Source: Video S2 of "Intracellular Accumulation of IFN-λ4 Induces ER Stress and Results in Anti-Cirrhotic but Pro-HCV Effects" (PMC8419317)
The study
The authors combine genetic analysis of hepatitis C patients with cell experiments to ask how interferon lambda 4 (IFN-λ4), a type III interferon made only by carriers of one IFNL4 allele, affects liver cells. The cell work compares human liver cell lines made to express IFN-λ4 or the related IFN-λ3.

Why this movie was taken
It follows living HepG2 cells (human hepatoma line) over many hours while they express IFN-λ4. Cells were transiently transfected with an IFN-λ4-Halo construct and stained with a cell-permeant TMR Halo-tag ligand, so red reports the tagged IFN-λ4. No other marker is listed for this movie. Single panel, confocal, 40x oil lens, in a temperature- and CO2-controlled chamber. Imaging started 24 h after transfection, one image per minute. The stated total is 12 h, but the printed clock runs from about 01:56 to 17:36 (h:min); its zero point is not explained. Scale bar 10 µm (from the matching figure legend).

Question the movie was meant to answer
What happens over time to the cells expressing IFN-λ4, and to the red signal in them?

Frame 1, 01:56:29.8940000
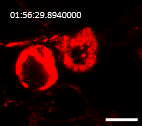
HepG2 hepatoma cells are making IFN-λ4-Halo from a transiently transfected plasmid, and the TMR ligand binds the tag covalently, so the signal follows the fusion protein wherever it goes. A type III interferon normally enters the ER through its signal peptide, is folded and glycosylated, passes through the Golgi and is secreted to act on IFNLR1/IL10R2 receptors. In other work, IFN-λ4 is secreted poorly and accumulates inside cells, where it can load the ER folding machinery. The movie therefore tests whether producer cells clear, export or tolerate this protein, or are harmed by it.

At this point two neighbouring cells are strong producers. In each, IFN-λ4 fills the cytoplasm around a dark central area, most likely the nucleus, as expected for protein held in the ER, although no ER marker confirms this and near-saturated signal hides fine structure. The rounder cell has a smooth, dense cytoplasmic rim, thicker on one side. Its neighbour is more angular, with a small bright spot within or over its dark area, and a thin labelled process nearby probably belongs to it. Surrounding cells are only faintly outlined, probably low expressers or untransfected cells with residual dye. Neither bright cell shows blebbing or fragmentation, so both appear intact.

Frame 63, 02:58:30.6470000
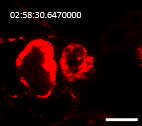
The angular producer is rounding up and remodelling its cytoplasm. Its corner condenses within about ten minutes into a compact, IFN-λ4-filled knob, which persists for half an hour, shrinks, and is gone from the plane by 02:48. Retraction of a protrusion or a slow bleb fits, and the knob may have been resorbed or left focus. The beaded process fades beside this cell, as if retracting or breaking. Its once nearly solid IFN-λ4 rim becomes thinner and net-like with dark gaps, perhaps from ER dilation or vacuolation under protein load, although focal change or a loss of brightness could also reveal such texture.

The rounder cell stays intensely labelled but elongates, and its IFN-λ4 concentrates along the side facing its neighbour while the opposite rim thins and breaks up. Its dark area enlarges with it, so calling this simply the nucleus is less secure: a swelling vacuole is possible. Neither cell has fragmented, and nothing here demonstrates secretion or death.

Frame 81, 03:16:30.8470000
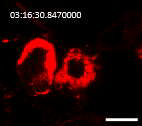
The smaller producer, the one that had rounded up, is still actively reshaping, so it has not simply collapsed. Its net-like cytoplasm fills in with IFN-λ4, mainly on the sides away from its neighbour, while the spot within its dark centre fades and leaves a smoother outline, as expected for a nucleus. This recovery weakens the idea of progressive vacuolation; focus and cytoplasmic flow probably explain part of the earlier thinning. By 03:08 it carries a small bulge with an unlabelled lumen, which persists and then flattens. A bleb or a peripheral vacuole would fit. A broad IFN-λ4-filled lobe then extends toward the neighbour within about four minutes, faster than new synthesis would build it, so existing cytoplasm probably moved there or into focus.

The larger producer's IFN-λ4 withdraws further into a one-sided cap, with the far rim lost by about 03:04. Granular signal appears late in its dark area, perhaps cytoplasm entering the plane. Neither cell has fragmented, and transfer between them is not shown.

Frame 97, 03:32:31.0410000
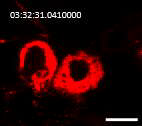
The smaller producer keeps regaining a full, IFN-λ4-rich cytoplasm. Its section widens from roughly 12 to 15 µm, its upper bulge flattens into the rim, and its dark nucleus-like centre also broadens slightly. Because nucleus and cytoplasm widen together within 16 minutes, the cell has probably shifted so that the plane cuts a wider level, or it is swelling; new IFN-λ4 synthesis alone would not enlarge both. A few unlabelled holes about 1 µm across appear from 03:24 in the lobe facing the neighbour and persist. They could be vacuoles, lipid droplets or other organelles that exclude IFN-λ4, so limited vacuolation remains possible.

In the larger producer, the faint granular signal gives way between 03:20 and 03:24 to a bright, net-like IFN-λ4 mass, as the thin arc at that pole disappears. The mass then joins the cap, partly closing the ring, so cytoplasm is probably moving around the dark compartment or into focus. Both cells remain whole.

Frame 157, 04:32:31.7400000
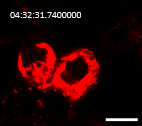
The two producers keep redistributing their IFN-λ4-filled cytoplasm. In the smaller cell, angular lobes form and flatten, and by 04:02 several unlabelled holes lie beside the nucleus-like centre. At 04:22 a small ring of IFN-λ4 still separates this centre from the neighbour-facing side. By 04:32 the dark area has expanded into that region, from about 6-7 to 8-9 µm across over the hour, without the whole cell widening. This differs from the earlier joint widening and fits vacuoles opening beside the nucleus, but nuclear rotation or a shift in focus remains possible. The surrounding cytoplasm thins on one side and gathers into a point on the other.

The larger producer loses its rim at the upper pole from about 03:42, while its net-like mass persists, expands into the dark compartment and joins the far arm by 04:22-04:32. A small IFN-λ4-bordered hole in this mass lasts the hour, so it is probably a vacuole or another excluded organelle. Neither cell has fragmented or obviously lost its IFN-λ4.

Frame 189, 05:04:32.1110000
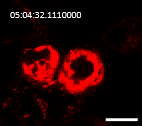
The smaller producer is still reshaping its cytoplasm and has not kept the enlarged dark centre seen at 04:32. By 04:36 IFN-λ4-filled cytoplasm closes the gap in its rim. The pointed lobe becomes a blunt knob around one or two unlabelled holes, probably vacuoles or other excluded organelles, which persist to 04:52 and are gone with the flattened knob by 05:00.

Between 04:52 and 05:00 the dark centre contracts to about 7 µm and rounds up as IFN-λ4 fills its dim, neighbour-facing corner. This reversal weakens the earlier idea of vacuoles opening there; cytoplasm lying above or below the plane, with the nucleus turning, fits better.

In the same step the apparent bridge between the cells gives way to a narrow gap, and the larger producer's far arm shortens. Both cells changing together suggests a focal shift, perhaps with loosened contact. The larger cell's small IFN-λ4-bordered hole survives, favouring a stable organelle. Both cells remain intact and strongly labelled.

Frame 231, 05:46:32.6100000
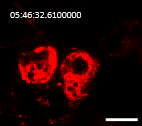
The smaller producer is polarising and starting to lose labelled IFN-λ4 from the plane. It pushes IFN-λ4-rich cytoplasm into a lobe at its lower pole, away from the nucleus-like centre. A ragged, granular edge forms beside this pole at 05:18-05:32 and is gone by 05:40, as the lobe narrows and lengthens. The rim facing the neighbour and at the opposite pole meanwhile thins and becomes patchy. Redistribution into the lobe, with actin-driven protrusion or contraction the probable cause, explains only part of this, because the cell's total signal falls by nearly a fifth between 05:15 and 05:45 while its neighbour holds steady. Cytoplasm leaving the plane, degradation or leakage could account for the rest. By 05:46 three holes, each about 1 µm, appear in the lobe, probably vacuoles, lipid droplets or other excluded organelles.

The dark centre shrinks gradually from about 7 to 5 µm. Nuclear condensation is possible, but without a DNA marker a plane nearer the nuclear edge fits as well.

The larger producer loses its thin upper arc, while its net-like mass and far arm merge into a continuous basket of IFN-λ4. A labelled spot between the cells at 05:36-05:46 could be a shed vesicle or a process tip. Neither cell has clearly fragmented.

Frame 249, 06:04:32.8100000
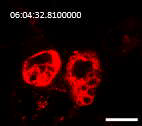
The smaller producer's cytoplasm is becoming more vacuolated, the clearest such trend so far. Its three holes blur around 05:52, so they cannot be followed one by one. By 06:04 about five or six rounded, IFN-λ4-bordered holes fill the lower lobe and reach up one flank beside the nucleus-like centre, the largest nearly 2 µm across. If IFN-λ4 is in the ER lumen, a swollen ER should be labelled unless the protein is diluted or membrane-bound. Unlabelled holes therefore fit endolysosomal vacuoles or lipid droplets, common in HepG2, at least as well. Focus may still add to the apparent number.

The dark centre re-expands from about 5 to 6 µm, arguing against irreversible nuclear condensation.

The larger producer rebuilds its upper arc from 05:52, closing its rim by 06:04, so the earlier loss was reversible or focal. Its bordered hole persists. The spot between the cells disappears, and a faint strand near there by 05:58-06:04 favours a thin process over a shed vesicle, without showing transfer. Both cells remain whole.

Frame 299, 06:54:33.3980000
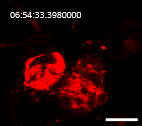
The smaller producer balloons and loses its organisation, the most death-like event so far. Its IFN-λ4 signal, fading since about 05:30, reaches roughly 70% of its 05:15 level by 06:30 while its neighbour does not dim, so a whole-field focal change cannot explain the loss. At 06:38 a granular ring still encloses the nucleus-like centre, but the outline is widening and labelled bits lie beyond its edge.

By 06:40 the ring and lower lobe have collapsed into ragged clumps toward the neighbour, and a nearly empty, thinly outlined blister about 10-11 µm across bulges from the opposite flank. It shrinks to about 7 µm by 06:44 and 4-5 µm by 06:46, and is no longer clear by 06:50. A second round outline beside the lower lobe at 06:40 fades by 06:46; it could be another bleb or a neighbouring process. A smaller blister lies lower on the flank by 06:54.

A blister excluding most IFN-λ4 fits membrane detaching from the cortex and filling with fluid, and its quick loss fits rupture or deflation. In other work, apoptotic blebbing can be followed by membrane rupture as secondary necrosis (PMC12697764). This cell is therefore probably dying, although without a death or permeability marker the mode and moment of rupture are unproven. The bright spot that stays beyond its edge from 06:46 may be a shed fragment.

The larger producer stays bright and whole through these frames. The earlier vacuolation now looks more like a prelude to injury, but a causal role for IFN-λ4 is not shown.

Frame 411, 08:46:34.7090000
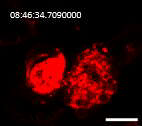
The smaller producer keeps its IFN-λ4 after ballooning but does not rebuild its former architecture. The ring, lobe and large blister do not return. IFN-λ4 reoccupies the upper part by 07:12, and a coarse network around a dark area persists to 08:28 while the section grows from about 140 to 200 µm². Its interior also becomes much stiller: IFN-λ4 patterns 30 minutes apart correlate at about 0.8, against 0.4 in the hour and a half before the collapse. A swollen, burst cell that holds IFN-λ4 in ER remnants or aggregates would fit best; an injured survivor is not excluded. By 08:46 the signal appears as granules across a section about 15 by 20 µm, shrinking the dark area, as if ER were fragmenting or protein aggregating. Retained signal does not prove an intact membrane, because bound protein could remain in a permeable cell. The bright spot beyond its upper edge stays put and nearly meets the granular cytoplasm, favouring an attached piece over a freely drifting fragment.

The larger producer loses its outer rim by 07:32, then IFN-λ4 gradually fills its dark compartment. By 08:46 it is a nearly solid body with a few small holes, separated by a dark crescent from a faint outer arc. Cytoplasmic condensation or a plane missing the nucleus is possible. A brief apparent contact at 08:28 is gone by 08:46. Both cells change together between 08:38 and 08:42, so focus probably contributes to this step, including the granules.

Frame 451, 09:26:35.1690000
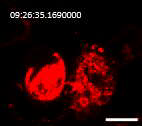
The smaller producer is drawing in its granular cytoplasm, and IFN-λ4 is partly regathering into coarser strands. The granular state lasts past 09:00, so it was not a momentary focal change. By 09:26 the dark area has widened again and the flank beyond it has thinned. From 09:06 an IFN-λ4-bordered ring nearly 3 µm across persists near the lower pole, probably a vacuole with labelled membrane or cytoplasm around it. As the edge facing the neighbour pulls back, a narrow labelled strand spans the gap at 09:20-09:26. A retraction fibre or new protrusion would fit; transfer is not shown. The bright spot at the upper edge still moves with the cell, supporting attachment.

The larger producer stays dense, but its outer arc shortens to a side arm by 09:12-09:26 while its opposite tip draws out into a hook. The two arms partly enclose an unlabelled space, so the nucleus or a large vacuole may lie beside the IFN-λ4 mass. A new hole facing the neighbour persists from 09:06, suggesting continued vacuolation. Neither cell shows wholesale loss of IFN-λ4.

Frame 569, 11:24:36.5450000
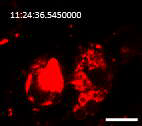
The larger producer is now the one changing most: its IFN-λ4-rich cytoplasm is condensing and pulling away from the cell edge. The hook's tip separates by 09:46 and is lost as a distinct spot by 10:24. Holes at the lower pole then open out, leaving labelled stalks to the rim at 10:24 that thin and break by 11:24. What remains is a smooth, nearly hole-free mass about 8 by 10 µm, surrounded by dim space and peripheral patches that still outline a rounded cell. This slow, one-way change over more than an hour suggests ER collapse or injury more than focus drift. IFN-λ4 entering the nucleus could look similar, and death is unproven. The neighbour-facing hole fills in, so it did not mark continuing vacuolation.

The smaller producer's granules gather into coarser clumps as its dark area widens and its far flank thins. Its ringed vacuole persists for two hours, supporting a real organelle. The strand between the cells fades by 09:40-09:52 and reappears as a beaded thread at 09:58-10:04. By 11:24 only a pointed edge is left facing the neighbour, so the link was intermittent, as a stretched retraction fibre would be, and transfer is not shown.

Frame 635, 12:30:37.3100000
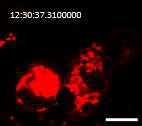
The larger producer holds its IFN-λ4 in a dense mass of roughly 9 by 10 µm, so condensation has stalled rather than progressed. The mass instead changes shape: its peak tilts away from the neighbour, and a notch opens on the far side from 11:46 and deepens by 12:08. Below it, the faint granular signal clears by about 11:56, leaving a smooth dark space bounded by a thin rim. A large vacuole, a fluid-filled blister or a displaced nucleus would fit. By 12:30 a curved arm rejoins the peripheral patch to the mass, so "one-way" at 11:24 was too strong, although the whole field shifts in that step and a new plane may contribute.

The smaller producer remains coarsely clumped. Its ringed vacuole is clear until 11:46 and no longer distinct by about 12:00, through collapse or focus. Its pointed edge is drawn into a thin strand that spans the gap from about 12:00, is brightest at 12:12 and shortens again by 12:30. A fibre stretched as the neighbour moves would fit as well as a new protrusion, and transfer is not shown. Both cells retain abundant IFN-λ4; their viability is unresolved.

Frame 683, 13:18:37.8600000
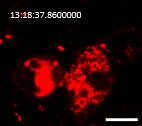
The larger producer's dense IFN-λ4 mass is shrinking in section again, so "stalled" at 12:30 was premature. From 12:46 to 13:10 it narrows steadily from about 9 to 4-5 µm, leaving a column about 12 µm long by 13:18. The peripheral patches disappear and the dark space on its far side widens within a faint outline, as expected if the ER-rich cytoplasm were collapsing away from a swollen vacuole, blister or displaced nucleus. Cytoplasm leaving the plane could also contribute, and saturation hides any change in protein amount. The notch closes into an IFN-λ4-bordered hole about 2 µm across by 12:54 that lasts to 13:18, favouring a vacuole.

By 13:18 a dim bulge almost reaches the neighbour, possibly a blister; transfer is not shown.

The smaller producer changes little until 13:10, then its granular cytoplasm spreads over a wider section. Since both cells change in that step, focus may contribute. A ringed hole is visible again at its lower pole from 12:38-12:46, so the earlier loss may have been focal.

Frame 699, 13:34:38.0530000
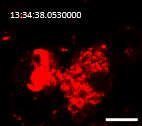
The labelled gap between the two producers closes as IFN-λ4-bearing material appears on both sides. From 13:24 granules occupy the larger producer's dim neighbour-facing bulge while the smaller cell's pointed edge broadens toward it. By 13:32-13:34 their signals meet with no resolvable gap. The bulge filling makes an empty, fluid-filled blister less likely there. Renewed spreading or tighter adhesion would fit, but both cells gain about 30% in signal between 13:12 and 13:36, and both lose their former patterns together. A slow shift to a fuller plane therefore probably explains much of the apparent approach. Without a membrane marker, fusion and transfer are not shown.

The larger producer's dense mass also broadens at its waist, from about 5-6 to 7-8 µm, so the collapse described at 13:18 was not one-way. Its upper part lengthens while the bordered hole narrows to an elongated slot, as if cytoplasmic tension were deforming a persistent vacuole. The smaller cell stays granular, and its lower ringed hole becomes less distinct. Both retain abundant IFN-λ4, but this does not show that the cell that ballooned earlier is still alive.

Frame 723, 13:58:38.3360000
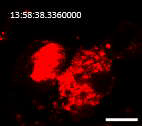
The larger producer's IFN-λ4 body fills out again, so the narrow column seen around 13:18 was not a terminal collapse. The far-side border of its slot-like hole fades by 13:38, and IFN-λ4 fills that flank by 13:42-13:46. The upper part then widens steadily from about 5 to 8-9 µm, giving a nearly solid oval by 13:58. A vacuole closing, with cytoplasm flowing back, would fit. Its neighbour's section and signal grow over the same minutes, however, so slow drift to a fuller plane is at least as likely, and saturation prevents any claim of new synthesis.

The broad contact of 13:34 does not last: the larger cell's granular bulge is drawn into its mass by 13:42, leaving a narrow junction that alternates between faint gap and touch, which argues against stable fusion.

The smaller producer's neighbour-facing corner turns from granules into a denser lobe from 13:50, with a hole about 1 µm across persisting beside it. Granules may be regathering there, or the plane may now meet denser remains of the cytoplasm. The spot at its upper edge separates from the receding granules, weakening the case for firm attachment.

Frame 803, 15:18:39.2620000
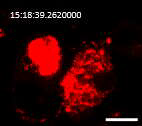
The larger producer consolidates its IFN-λ4 into a compact, smooth-edged body and draws away from its neighbour. The re-expansion seen at 13:58 therefore did not restore a hollow, net-like cytoplasm. The ragged flank is smooth by 14:12, when the junction also opens, and the gap widens to about 3 µm by 15:18, further evidence against fusion. The mass stays near 10 by 12 µm but passes from a pear shape to a bean with an indented far flank, so it is reshaping rather than shrinking. Cytoplasmic contraction or ER collapse would fit, though saturation hides its interior. A small hole near its upper pole persists from 14:12, probably a vacuole, and granules outside the far flank suggest that the cell extends beyond the mass.

The smaller producer remains granular, with its denser corner retained. Its discrete holes blur by about 14:52, and by 15:18 strands enclose several pockets, so its cytoplasm is still rearranging, although focus may contribute. Neither cell shows wholesale loss of IFN-λ4; death remains unproven.

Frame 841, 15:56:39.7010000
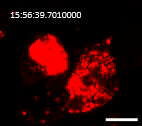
The larger producer keeps its IFN-λ4 in a compact, saturated mass but is slanting it toward the neighbour. Its lower end bulges that way from 15:32, widening the mass from about 10 to 12 µm and smoothing the indented flank. The upper-pole hole broadens, and by 15:56 it opens into a dim, granular shoulder. A peripheral vacuole opening out or cytoplasm withdrawing from that pole would fit. The gap persists because the neighbour's dense corner shifts away, so contact is not re-established.

The smaller producer changes little until 15:50, except that paired IFN-λ4-bordered holes, each nearly 2 µm across, clear near its lower pole at 15:36-15:44, then blur. By 15:56 its central strand is lost, pockets open beside the dense corner and below it, and dim signal enters the far-flank dark area. Vacuoles merging could explain this, but puncta outside both cells also change in that step, so a new focal plane probably contributes. Neither cell visibly lyses or broadly loses IFN-λ4.

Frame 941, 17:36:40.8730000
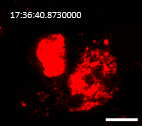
The larger producer ends the movie still holding its IFN-λ4 in a compact body that turns upright and becomes slightly slimmer. Its span toward the neighbour falls steadily from about 12.5 µm at 16:20 to 9 µm at 17:36, while its own short axis shrinks only from about 10.5 to 9 µm and its length changes little, so reorientation explains most of the change. The far-flank granules dwindle, as if peripheral cytoplasm were gathered in or left the plane. A small notch facing the neighbour appears by 16:28 and fills by 17:20, and by 17:04 an arm closes over the dim upper shoulder, so the opening there was reversible.

In the smaller producer, the pocket below the dense corner becomes a rounded, faintly outlined space about 4 µm across and persists to the end, flattening last. That favours a large vacuole or fluid-filled pocket over the focal change suspected at 15:56. Granules occupy the far flank from 16:12 to 17:20, then thin at 17:36, probably partly through focus.

Both cells keep abundant IFN-λ4 after more than 15 h, fitting poor export. The larger one remains whole and condensed. The smaller one most likely died around 06:40, because it ballooned, never rebuilt its ring and stayed granular, although retained signal and the lack of a viability marker leave this unconfirmed.

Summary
HepG2 cells normally send a type III interferon through the ER and Golgi for secretion. In other hepatoma cells, most IFN-λ4 is retained in the ER and causes ER stress (PMC8360984). The TMR ligand binds Halo covalently, so the signal follows tagged IFN-λ4. Two neighbouring producers start (01:56) with IFN-λ4 filling the cytoplasm around dark, probably nuclear, centres.

Until about 05:00 both move cytoplasm around, largely reversibly. The smaller producer dims from about 05:30, gains unlabelled holes by 06:04, and at 06:38-06:40 loses its ring as a nearly empty blister about 10-11 µm across bulges out. The blister shrinks and is gone by about 06:50. The cell then widens, becomes granular by 08:46, and its interior rearranges far less than before. It never regains its ring.

The larger producer's hollow fills by 08:46. Its IFN-λ4 pulls away from the cell edge by 11:24, narrows to a column by 13:18, fills out by 13:58 and ends as a compact mass at 17:36. The brief contact near 13:34 comes as both cells brighten and change together, so a drifting focal plane probably contributes. ER stress would fit these changes, but no stress marker was imaged.

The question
One of the two producers most likely dies: its fading signal, ballooning within two minutes, blister loss and later stillness fit blebbing followed by rupture. The authors' caption likewise calls the movie apoptosis, with blebbing just before rupture. The frames themselves do not identify apoptosis, because no caspase, DNA or permeability marker was used, and they do not show the moment the membrane opens. The other producer stays whole to 17:36, with its IFN-λ4 condensed.

IFN-λ4 remains abundant in both across the printed 15 h 40 min, which fits retention but does not measure export. In the smaller cell the section signal even rises after 06:40, as its section widens; a changing plane or flattening could do this, and continued synthesis in a surviving cell is the alternative. Two cells, one focal plane and no IFN-λ3 or Halo-only control cannot attribute injury to IFN-λ4.

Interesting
1. The neighbours diverge: one balloons and becomes granular, the other condenses without ballooning (06:40 to 17:36). Dose, cell-cycle stage or ER damage could set the outcome. The divergence is clear, its cause unknown. Unsaturated z-stacks of many cells, with caspase, permeability, ER and DNA markers and IFN-λ3-Halo and Halo-only controls, would test this.

2. Dimming (from 05:30) and multiplying holes (by 06:04) precede the ballooning by about an hour or less. The holes could be endolysosomal vacuoles, lipid droplets or ER dilated with little IFN-λ4. In the companion movie some IFN-λ4 overlaps Rab7a-positive late endosomes, so the IFN-λ4-ringed holes seen later could belong to that pathway. I am moderately sure that some are real organelles, but not that they cause the break-up. LAMP1, BODIPY and an ER-lumen marker would identify them; a caspase inhibitor or chemical chaperones could test what drives the ballooning.

3. IFN-λ4 stays put in a cell that has probably ruptured. Aggregated or membrane-bound protein would explain this, whereas soluble protein should leak. Confidence is low because rupture is inferred. FRAP of IFN-λ4-Halo beside a permeability dye would show whether the retained protein is immobile and the membrane open.

